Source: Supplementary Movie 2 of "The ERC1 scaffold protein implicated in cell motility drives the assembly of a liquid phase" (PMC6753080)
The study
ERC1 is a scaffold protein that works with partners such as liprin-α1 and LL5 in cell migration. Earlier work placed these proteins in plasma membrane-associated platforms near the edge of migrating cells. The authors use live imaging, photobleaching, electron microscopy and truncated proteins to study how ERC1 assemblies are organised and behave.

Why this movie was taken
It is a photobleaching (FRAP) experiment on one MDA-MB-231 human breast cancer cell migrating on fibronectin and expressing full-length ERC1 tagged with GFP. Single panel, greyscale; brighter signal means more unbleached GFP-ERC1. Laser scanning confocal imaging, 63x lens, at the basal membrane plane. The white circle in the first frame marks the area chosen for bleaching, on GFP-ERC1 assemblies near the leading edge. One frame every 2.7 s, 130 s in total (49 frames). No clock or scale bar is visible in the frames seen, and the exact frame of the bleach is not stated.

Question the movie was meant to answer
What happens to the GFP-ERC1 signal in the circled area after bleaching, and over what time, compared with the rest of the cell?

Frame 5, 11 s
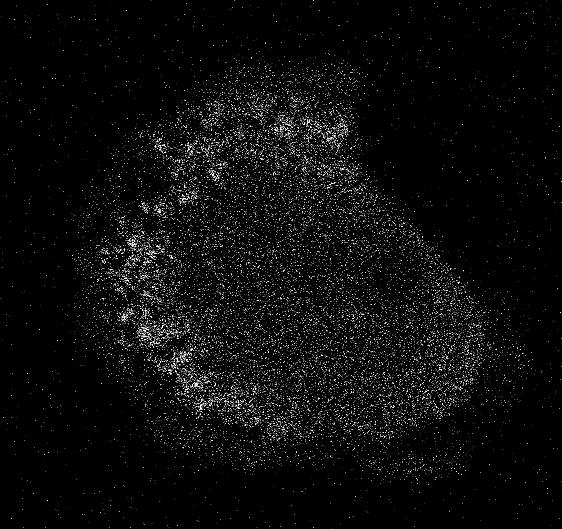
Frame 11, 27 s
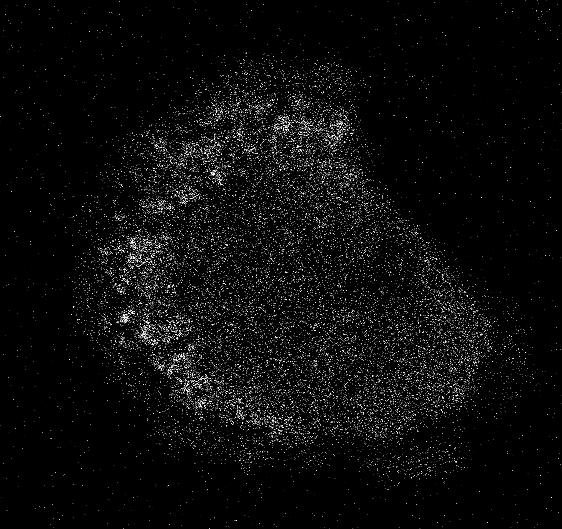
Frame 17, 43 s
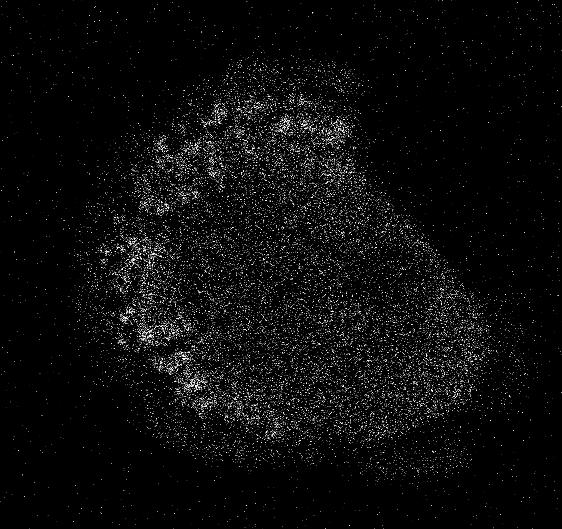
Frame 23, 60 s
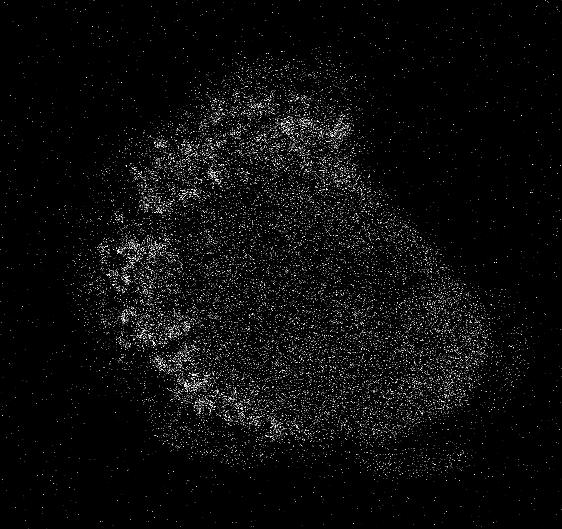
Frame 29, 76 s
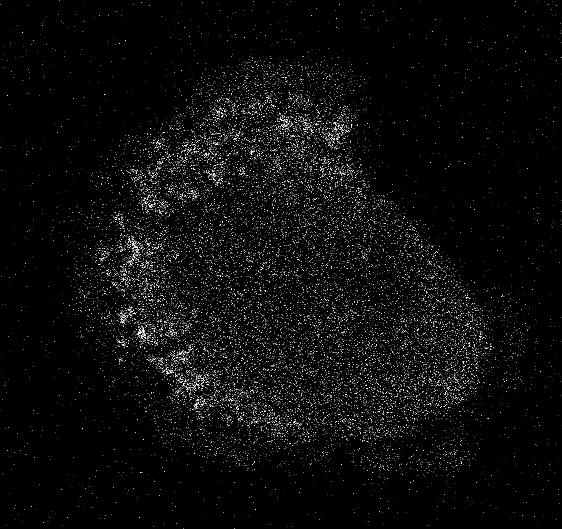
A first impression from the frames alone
Returning ERC1 rebuilds the old layout, so the platform pattern outlasts the molecules replaced in it. After nearly all local signal is lost at 11 s, patches and short bands reappear along the former arms and stem, not as an even haze. The unbleached arc and the margin hold their places, which argues against neighbours sliding in. Inference: sites that outlast single ERC1 molecules, either residual bleached ERC1 or a partner such as liprin-α1 or LL5, template the return. The two options differ: a self-templating ERC1 condensate needs no external anchor. Neither partner is labelled.

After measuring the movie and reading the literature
Bleached ERC1 patch refills in its old shape
In the one crawling cancer cell that could be examined, a bleached patch of the scaffold protein ERC1 refilled over about a minute in the same coarse Y shape, but only about half of the light returned and what holds the shape was not tested.

A crawling breast cancer cell carries ERC1 in a patchy arc behind its front. One Y-shaped patch was bleached between frames 4 and 5. The first reader saw it return in its old shape and inferred that something outlasting single ERC1 molecules templates the return. This is one platform in one cell, in one colour; no experiment here tests a template.

The coarse observation holds. The Y fell to 7% and climbed to about 46% of its starting brightness, with a half-time near 25 s. The refilled image matches the pre-bleach one at r = 0.88-0.94 from frame 14, rotated copies reach at most 0.59, and the best shift is zero until the last block. Discs from elsewhere in the platform average 0.10 and reach 0.55, and cell-edge shape explains almost none of it. Three measurements limit this. Only about 41% of the contrast came back. Within the Y, finer detail matches at 0.40-0.65, below the roughly 0.6-0.7 of unbleached discs. A blurred copy also passes the high-pass test. Arms and stem return; the short bands may be noise.

Residual signal is too weak to draw the late pattern. GFP dark-state reversal acts over seconds and is unlikely to be the main cause. The route of supply is mixed. Core and rim of the circle recover alike, but the part of the Y nearest the unbleached platform has a half-time of 17.6 s and the farthest 53.6 s, reaching the same level by the end. Some ERC1 therefore arrives from the inner side, by the platform or the cytosol. Patches do not slide in, and layout returns far from the unbleached edge as well.

The simplest account is exchange onto sites that stay put. In Movie 1 layouts fade over minutes, slower than exchange. A droplet in Movie 6 refills in place too, so refilling in place alone calls for no external template. The interpretation is partly supported: the layout outlasts the fraction that exchanged. About half the signal did not return, so retained bleached ERC1, a partner or an anchored condensate could each hold the shape.

The paper shows frames of this cell and plots intensity only; Fig. 3 and Supplementary Fig. 1 add no platform FRAP. The principle is in print: stable patches with exchanging components, and ELKS binding low-mobility scaffolds. What remains is a clean illustration, worth repeating over many cells with liprin-α1 or LL5 labelled or depleted.

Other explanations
1. Incompletely bleached signal: present at frame 5 (r 0.36, 7% of signal), then contrast grows about tenfold; 0.03. 
2. Reversible GFP dark state redrawing the old pattern: known, acts over seconds. May add to the first frames; growth continues to about 90 s, and the paper's GFP fusions have half-times of 19.9, 5.6 and 3.0 s. Not tested directly here; 0.05 as main cause. 
3. Lateral entry. Neighbouring patches sliding in as bodies: not seen, patches fixed. Molecules spreading along the platform from the inner side: for it, the near part refills about three times faster by fitted half-time; against it, the difference is small in raw values, the far part starts at once (0.20 against 0.23 at frames 8-13), the end levels match, and layout returns far from the unbleached edge too. 0.1 as main route, likely a contributor. Even so it would fill persisting sites. 
4. Haze shaped by cell edge: edge profile explains almost nothing; 0.02. 
5. What holds the shape: retained bleached ERC1, a partner (liprin-α1, LL5) or an anchored condensate, not separable. A free liquid drop is less likely: the paper's fusing droplets relax in about 4.5 s (Fig. 3b) while the Y stays irregular for 130 s (inference; different cell type and place).

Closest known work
Nearest: PMC8918791 (opened). Endogenous GFP-ELKS (ERC1) in islets recovers equally in centre and edge; molecules bind and unbind low-mobility scaffolds while clusters stay. Same: exchange on sites that outlast the molecules. Differs: cell type, endogenous level, small puncta, and no pre/post pattern correlation in the passages read. 
PMC4995097 (opened): cortical patches of this complex stay relatively stable for tens of minutes while components exchange (citing van der Vaart 2013, not opened). The same principle, stated outright. 
PMC5773524 (opened): GFP-ERC1 near invadosomes recovers to about 70%, t1/2 40 s, read as cytoplasmic exchange. 
PMC10337942 (opened): LL5β recruits ERC1 to platforms; interfering fragments disrupt them. 
PMC4169462 (opened): GFP photoswitching in FRAP. 
PMC5034239 (abstract only): a liprin-α1 fragment displaces ERC1 from the edge. 
Left as new: only the measured pre/post layout match in one overexpressing MDA-MB-231 cell.

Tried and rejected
Duplicate or spliced frames in the main movie: none. Drift: under 2 px. Residual signal, edge profile, rotations, shifts and foreign discs do not reproduce the match. The high-pass test cannot prove fine detail, so the claim was cut to coarse layout. My first view that refilling is uniform was withdrawn in part: core and rim agree but near and far thirds differ. The ring at 28-34 px starts at 0.73, so bleaching spread slightly past the circle, and it recovers only to 0.78. Movie 1 has repeated frames; the lag test was rerun on 66 unique frames with little change. Literature searches on pattern memory of active-zone scaffolds and on the KIF21A/LL5β FRAP paper gave no closer open paper.

